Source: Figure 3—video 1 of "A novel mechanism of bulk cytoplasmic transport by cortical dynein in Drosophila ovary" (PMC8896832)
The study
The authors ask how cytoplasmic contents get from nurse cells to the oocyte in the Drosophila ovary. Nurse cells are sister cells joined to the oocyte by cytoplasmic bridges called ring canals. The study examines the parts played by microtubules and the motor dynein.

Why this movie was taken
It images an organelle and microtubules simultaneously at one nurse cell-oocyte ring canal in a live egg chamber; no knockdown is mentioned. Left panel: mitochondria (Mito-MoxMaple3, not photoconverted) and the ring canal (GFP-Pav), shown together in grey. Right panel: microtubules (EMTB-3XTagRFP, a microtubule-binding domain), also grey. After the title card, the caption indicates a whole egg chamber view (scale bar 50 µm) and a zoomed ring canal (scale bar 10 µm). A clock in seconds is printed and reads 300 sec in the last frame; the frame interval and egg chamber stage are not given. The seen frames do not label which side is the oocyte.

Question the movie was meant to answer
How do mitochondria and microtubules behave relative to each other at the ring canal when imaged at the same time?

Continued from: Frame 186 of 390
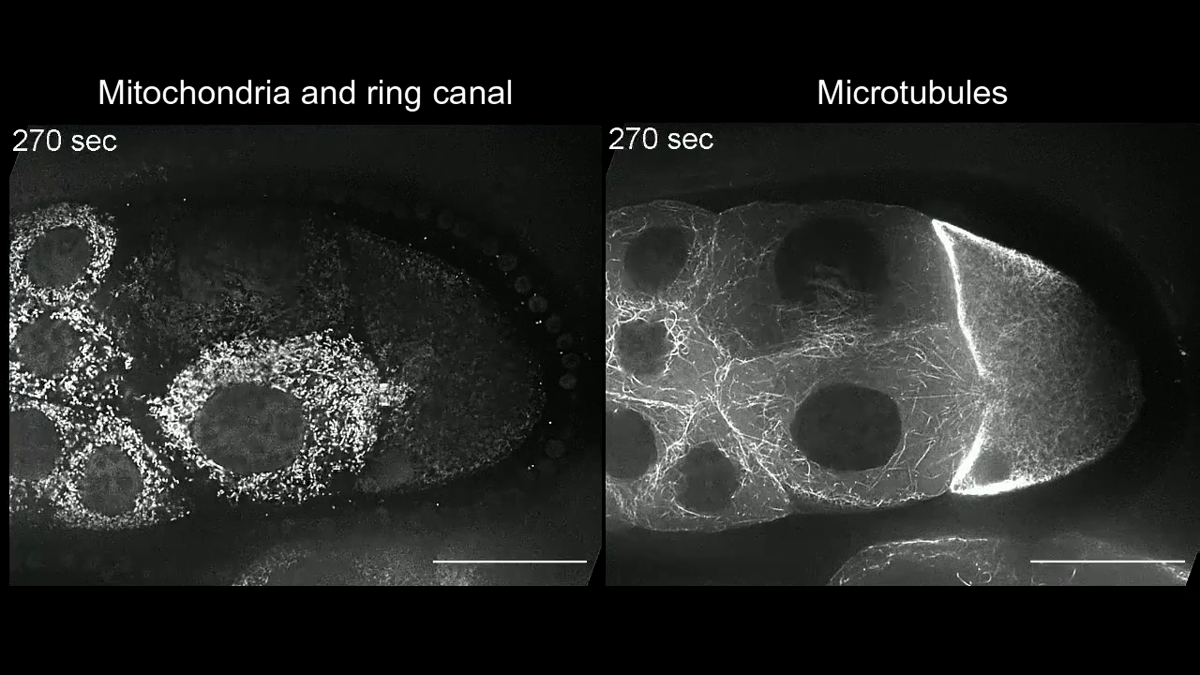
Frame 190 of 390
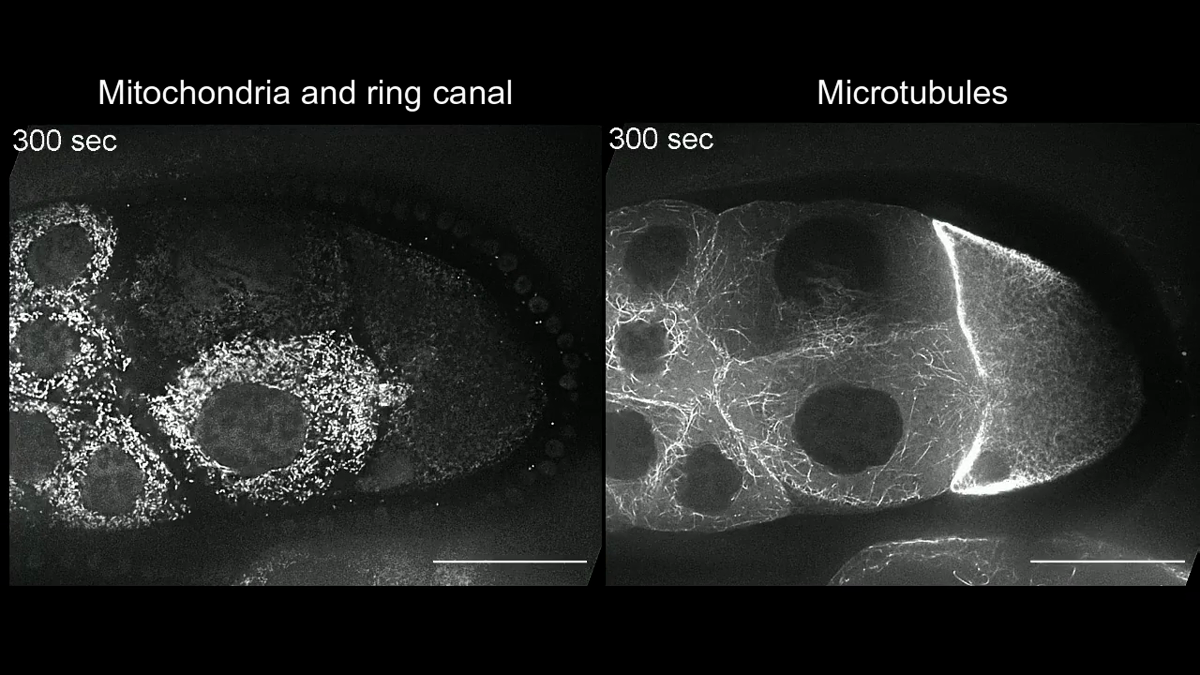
The nurse cell keeps mitochondria at its oocyte gateway through the last 30 s, with only local reshuffling: organelles around its nucleus change arrangement while the nucleus and the compact cluster past the border hold position. No mitochondrion can be followed across, and the oocyte does not brighten. Nurse-cell filaments also shift and bend slightly, but their main tracts persist, so a network can look stable for tens of seconds yet remodel over minutes. That slow change fits either sliding or turnover.

The dim nurse cell helps with an earlier doubt. Its microtubules are sharp, including some crossing the edge of its nucleus, and faint mitochondria are resolved among them. Depth alone therefore poorly explains its dimness, and lower reporter signal in that cell is more likely. Coupling between mitochondria and filaments remains unproven at this scale.

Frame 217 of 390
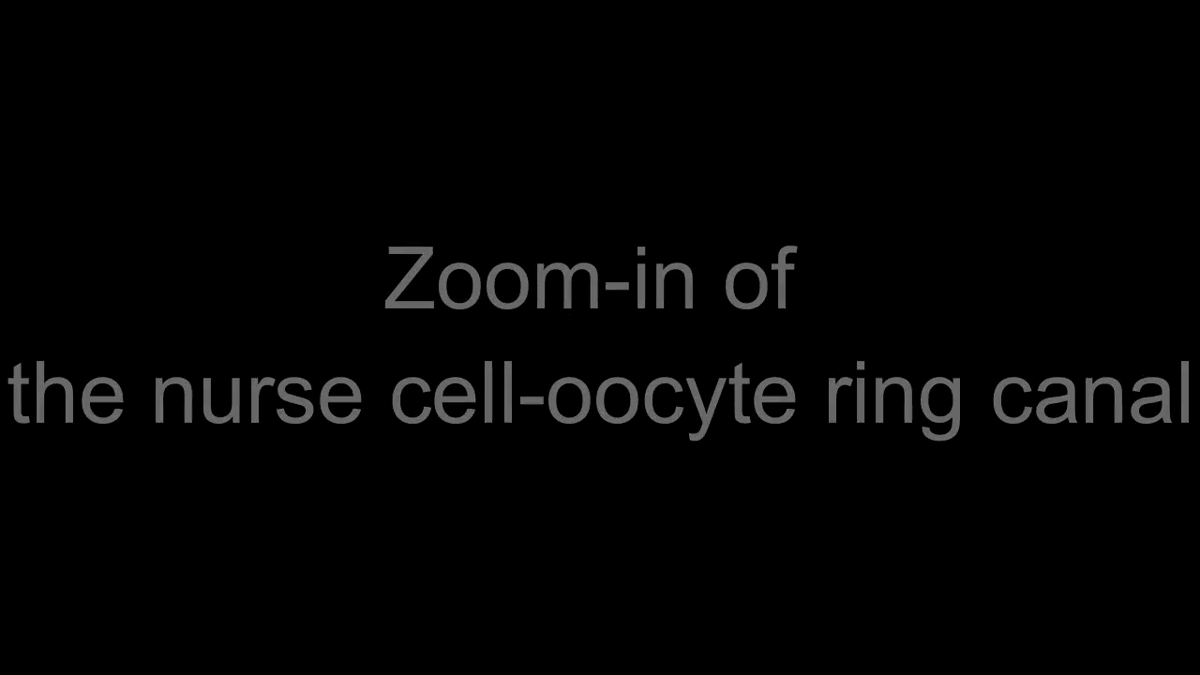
The egg chamber did nothing new here: the recording holds at 300 s, so the stillness of its mitochondria and microtubules is not a pause in transport, and a title then announces the nurse cell-oocyte ring canal up close.

The held view does clarify the gateway. Fine nurse-cell filaments still splay from the gap in the oocyte's anterior microtubule layer, next to the compact mitochondrial cluster, so the narrowing noted earlier did not seal the route. Other filaments run along the nurse cell's borders, where cortex-held dynein could probably reach them, although the motor is not labelled.

At the canal, mitochondria advancing past filaments that keep their bends and ends in place would favour travel along tracks. If both advance together at similar speed, carriage or shared flow becomes more likely. Neither has been shown yet.

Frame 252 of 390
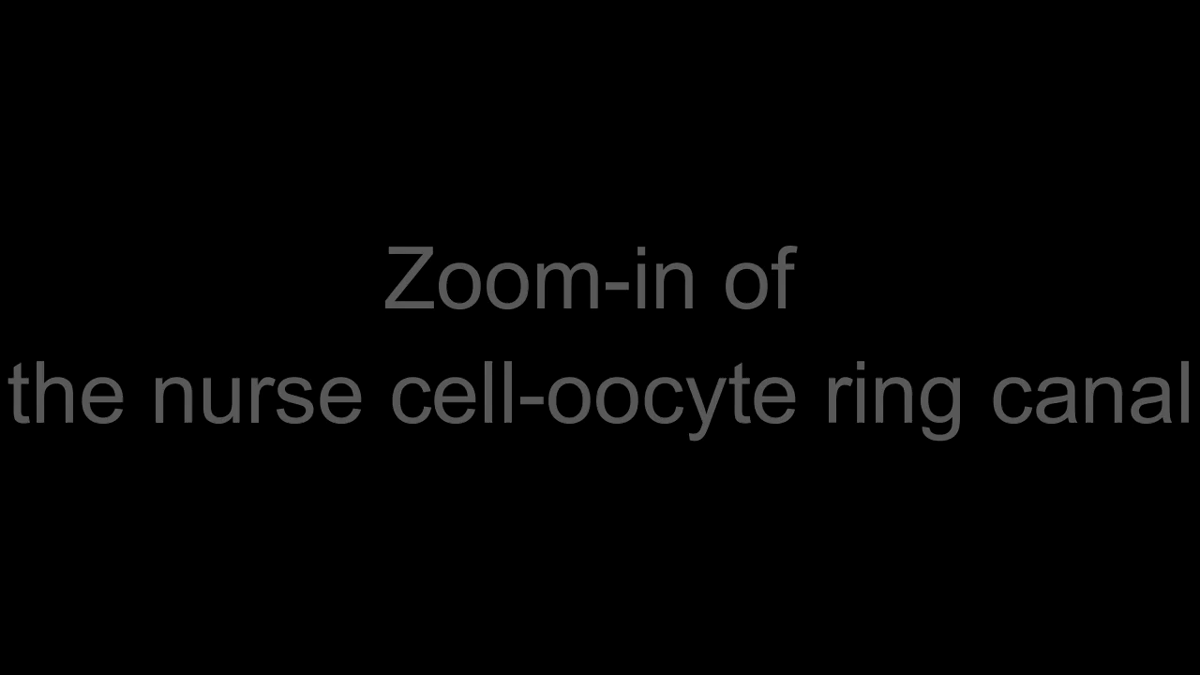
The egg chamber is out of view while the title for the nurse cell-oocyte ring canal comes and goes, so this interval adds no evidence on how mitochondria and microtubules move relative to each other.

Scale will matter at the canal. In other work, ring canals at mid-oogenesis are several micrometres across, whereas a single mitochondrion is usually less than a micrometre wide. Many organelles and filaments could therefore pass side by side, and the compact cluster seen earlier at the gateway need not mean a blockage. A wide canal could also hold different behaviours at once, with some mitochondria advancing, others waiting and some going back. One crossing would show only that passage is possible; delivery to the oocyte needs a consistent bias in direction among many mitochondria, and carriage needs nearby filaments to share that bias.

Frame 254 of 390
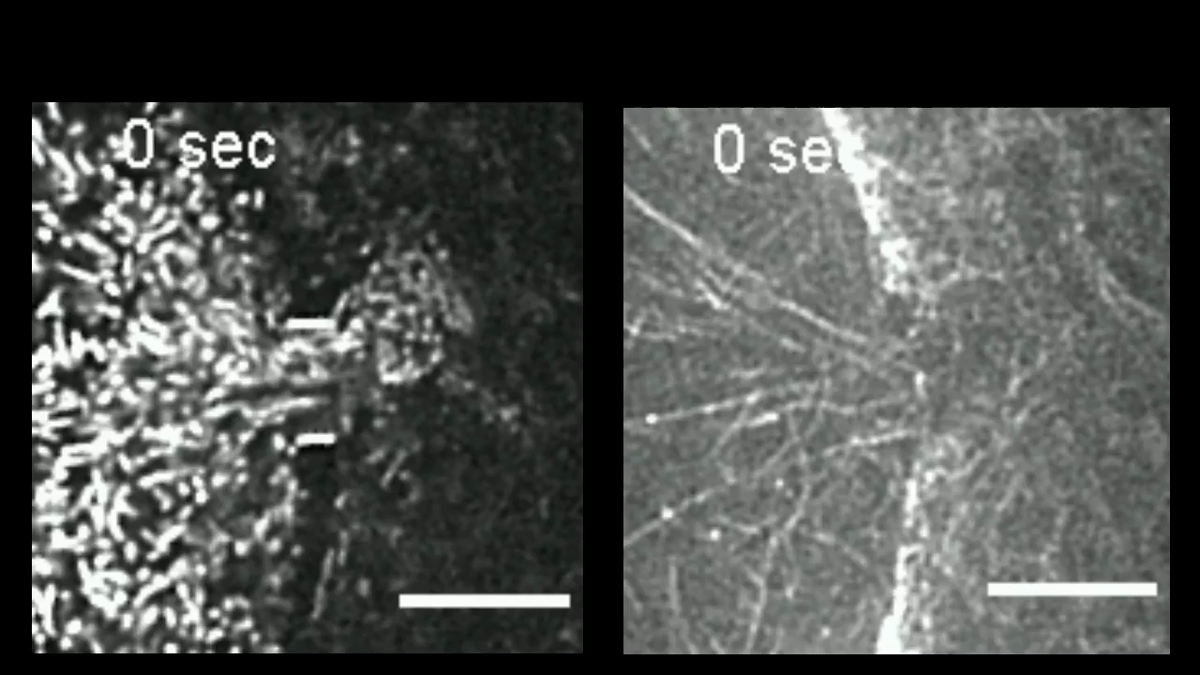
The nurse cell and oocyte share an open ring canal about 6–7 µm wide, with mitochondria spanning it. GFP-Pav marks its two rims as short parallel bars. Nurse-cell mitochondria are densely packed and variously oriented, but several near and within the opening lie lengthwise along the canal axis, as expected if flow, pulling or nearby filaments orient them. They fill the opening unevenly, leaving space near one rim.

Nurse-cell microtubules converge on the same opening, and some reach its oocyte side through the gap in the dense cortical layer. Beyond it the oocyte shows mostly finer, hazier filaments, while many mitochondria form a lobed cluster, off the canal axis and just inside the oocyte. These are organelles gathered past the opening, perhaps recently delivered, rather than a stopper within it.

Shared alignment fits tracks, carriage or common flow; this 0 s view shows neither movement nor filament polarity.

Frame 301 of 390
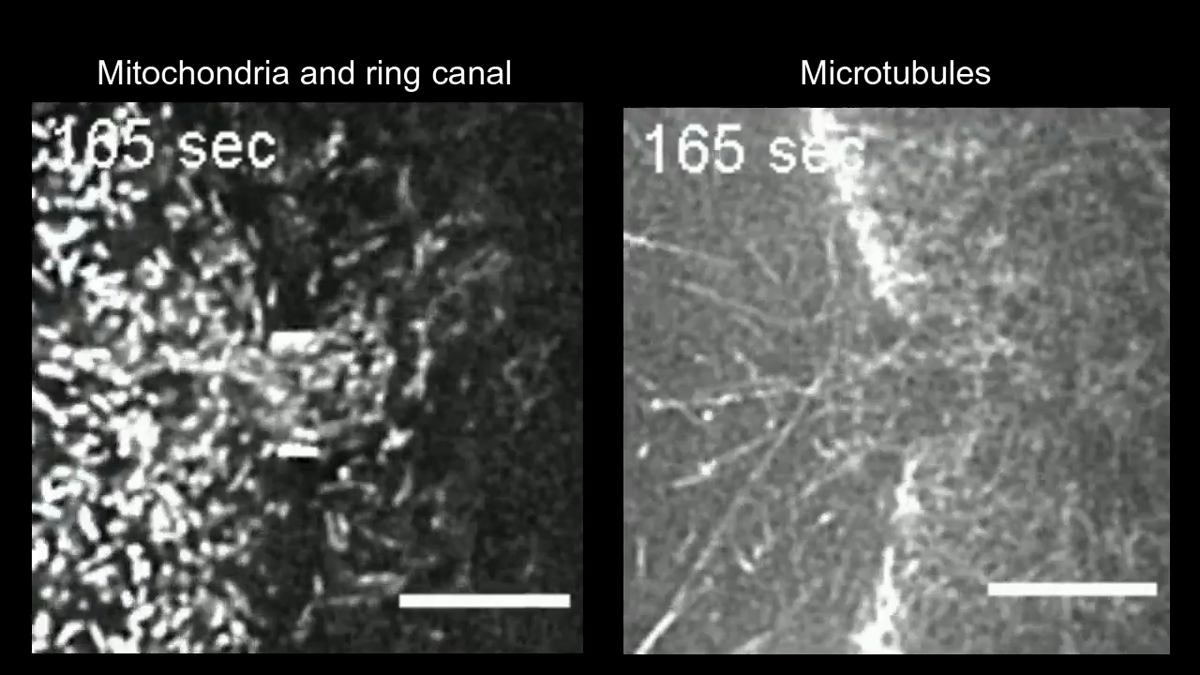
The nurse cell passes mitochondria into the oocyte while its microtubules remodel. Between GFP-Pav rims that shift only about 1 µm, and in the opposite direction, mitochondria move toward the oocyte on average at roughly 0.03–0.05 µm/s, and those just inside it move away from the canal at 0.02–0.035 µm/s. One group can be followed from the nurse-cell mouth at 0 s to beyond the rims by about 105 s. Mitochondria deeper in the nurse cell are at least as mobile but share no such oocyte-ward direction.

Mitochondria fill the emptier side of the opening by 75 s. The oocyte's lobed cluster loosens by 25–75 s, and mitochondria later lie on both sides of the canal axis, as expected if cytoplasm fans out beyond a narrow passage.

Nurse-cell filaments bend and regroup within tens of seconds. The original straight bundles largely disappear by 165 s, when other filaments reach through the gap. Filaments just inside the oocyte drift the same way as mitochondria, at only about 0.01 µm/s, and those in the opening show no net direction, though lengthwise sliding of evenly coated filaments could be missed. This weakens a fixed-track model and fits shared flow or carriage; matched speeds are not shown.

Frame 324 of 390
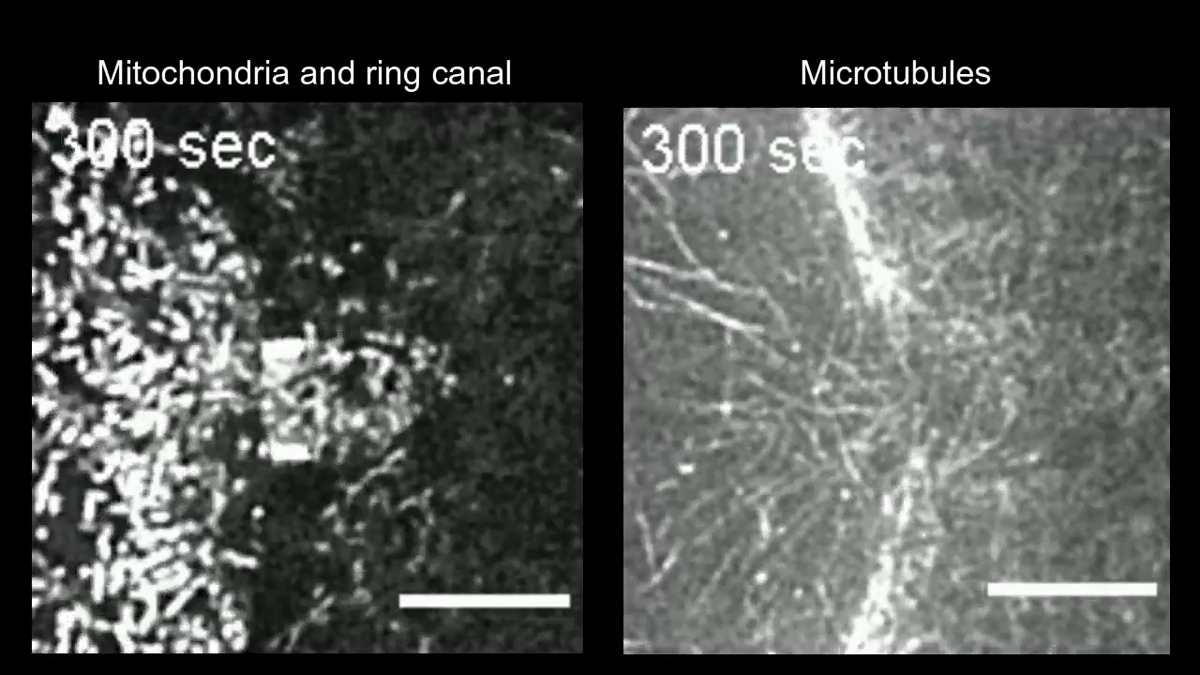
The nurse cell keeps the canal filled with mitochondria, but their drift into the oocyte slows to roughly 0.015 µm/s and is no longer measurable after 270 s. A long diagonal bundle leading toward the opening fades by about 235 s, and many shorter filaments radiate from the gateway by 255–300 s, some spreading into the oocyte. Another bundle bends sharply near its end at 235 s, then lies straighter. Bending suggests forces on the filaments, as sliding or flow would produce, but turnover could also rebuild the fan.

Inside the oocyte, mitochondria gather into a rounded cluster beyond the canal by about 180–215 s, while those off-axis thin out. A curved arc of microtubules borders its oocyte-facing side from about 180 s and advances some 1.5 µm by 290 s, at nearly the pace of the mitochondria behind it. The cluster may push these filaments aside, or both may ride in the same flow.

By 280–300 s, haze fills the space between the GFP-Pav rims, probably because the focal plane is grazing the canal wall, where flow would be slower. Slowing may therefore be partly a change of plane. The shared advance supports common flow or carriage without showing which component drives it.

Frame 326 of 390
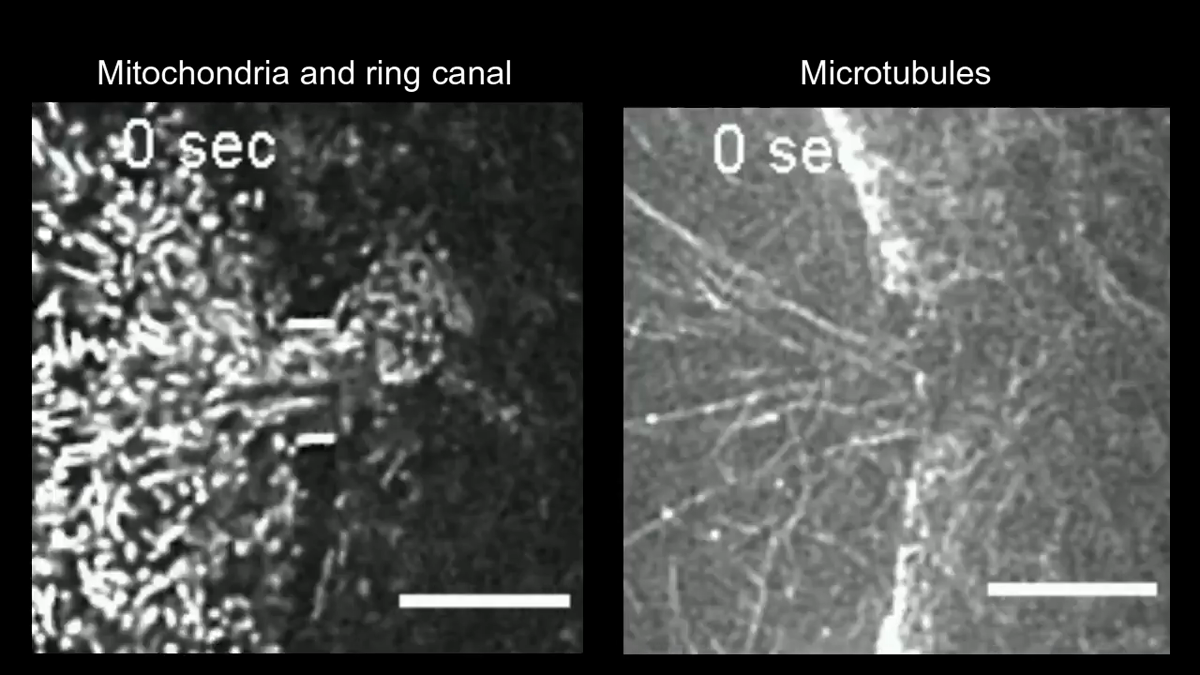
The nurse cell has not rebuilt its earlier arrangement: the clock is back at 0 s, so this jump compares the two ends of the same recording. At 0 s, several elongated mitochondria approaching and inside the canal lie along its axis, next to long, straight microtubule bundles that converge there. By 300 s, those bundles have given way to shorter radiating filaments, and mitochondria in the opening point in varied directions. The drift of mitochondria into the oocyte has also faded by then, so the lost alignment could reflect weaker flow as well as lost filament order, and two end points cannot separate these. Motion during exposure might also lengthen some mitochondria at the start.

The GFP-Pav rims at 300 s are thicker, about half a micrometre closer together and about 1.5 µm nearer the nurse cell. The oocyte's anterior microtubule layer shifts about 1 µm the same way, so canal and cell border move largely together. A section cutting the ring off-centre would thicken and approximate the rims, so a focal shift may explain some of the filament change too.

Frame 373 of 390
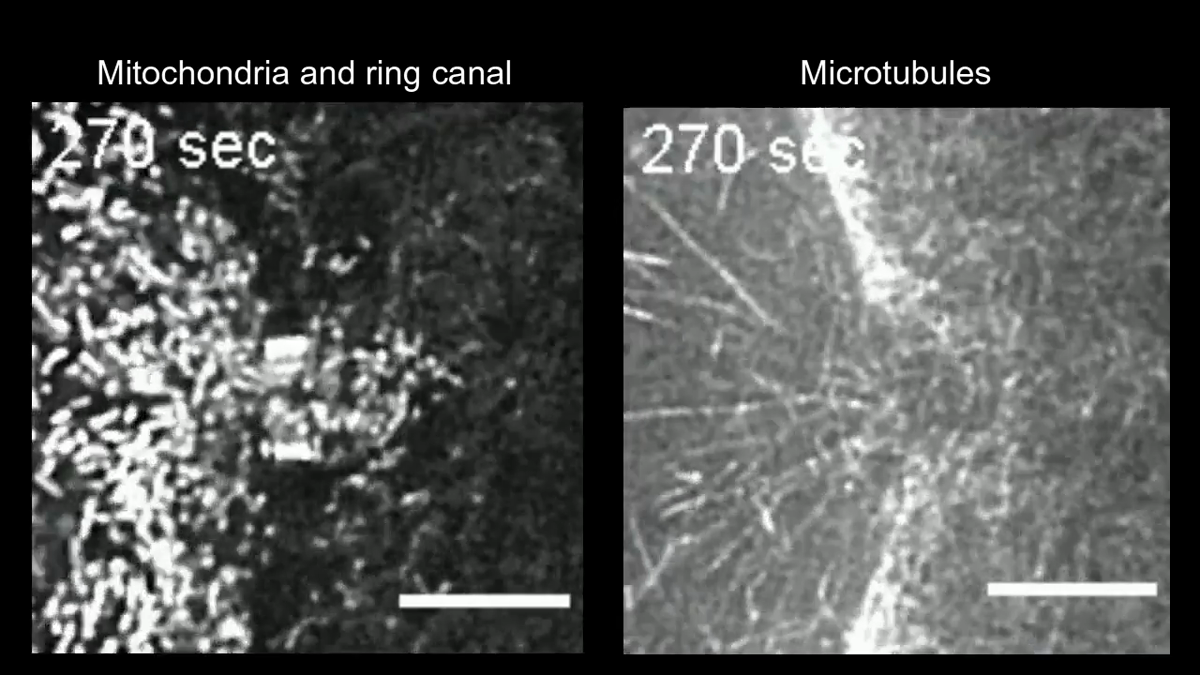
The nurse cell keeps moving mitochondria lengthwise through the canal after its straight microtubule bundles have bent or broken up. The replay shows curved, regrouped filaments at the gateway by 90–130 s, while mitochondria in the opening still lie mostly along its axis to about 180 s and lose that order by about 220 s. Their drift toward the oocyte follows a similar course, strongest to about 165 s and then falling to about a third. Alignment that outlasts straight tracks and fades as movement slows fits flow through a narrow passage, perhaps dragged by moving microtubules, though short or unseen filaments could also guide it.

The GFP-Pav rims help rule out part of the focal explanation. They shift about 1 µm toward the nurse cell by 90 s but the clearly isolated rim stays thin, thickening by about 165–180 s, so the early filament bending is probably genuine.

Inside the oocyte, the off-axis cluster loosens but persists to 130 s, then mitochondria gather into a rounded, more axial mass by 180–220 s. Changing outflow could redirect them. Net movement in this plane is into the oocyte, but one optical section cannot give the total delivered.

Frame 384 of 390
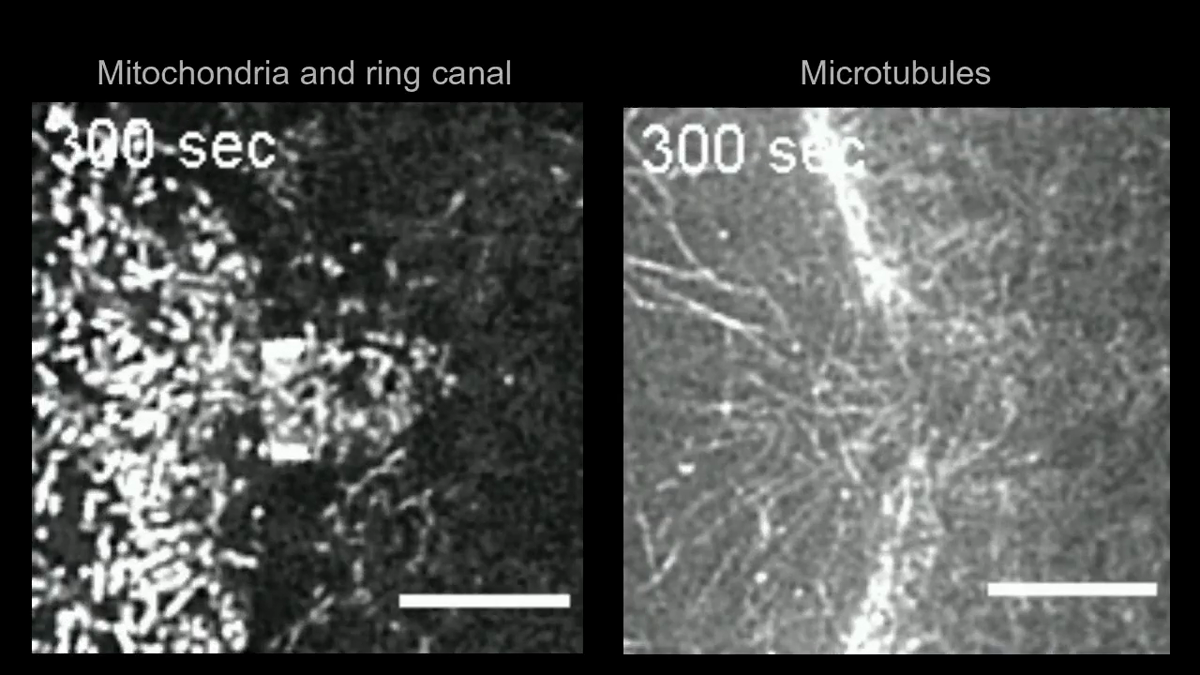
The nurse cell rebuilds filaments at the gateway within the last 30 s, while mitochondria stay packed in the canal with no measurable net drift into the oocyte. A long, straight filament pointing into the opening at 270 s is lost as a single tract by 285 s, and by 300 s many shorter ones radiate there, some from the edge of the cortical gap into the oocyte. The GFP-Pav rims barely move or thicken, so a large focal shift is unlikely; sliding, bending or turnover could rebuild the fan.

Just outside the entrance, mitochondria and filaments shift back together into the nurse cell at about 0.02 µm/s, faster than the rims. That brief shared recoil is what coupled cytoplasm would do, though it rests on few frames. Mitochondria in the opening keep their pattern at least as well as those deeper in the nurse cell, so the canal shows no faster flow at this stage; haze and thick rims may hide some movement. The oocyte's cluster stays just past the canal.

The recording then holds at 300 s. Overall, it favours mobile filaments and shared cytoplasmic movement over fixed tracks, but shows neither which component drives the other nor dynein's role.

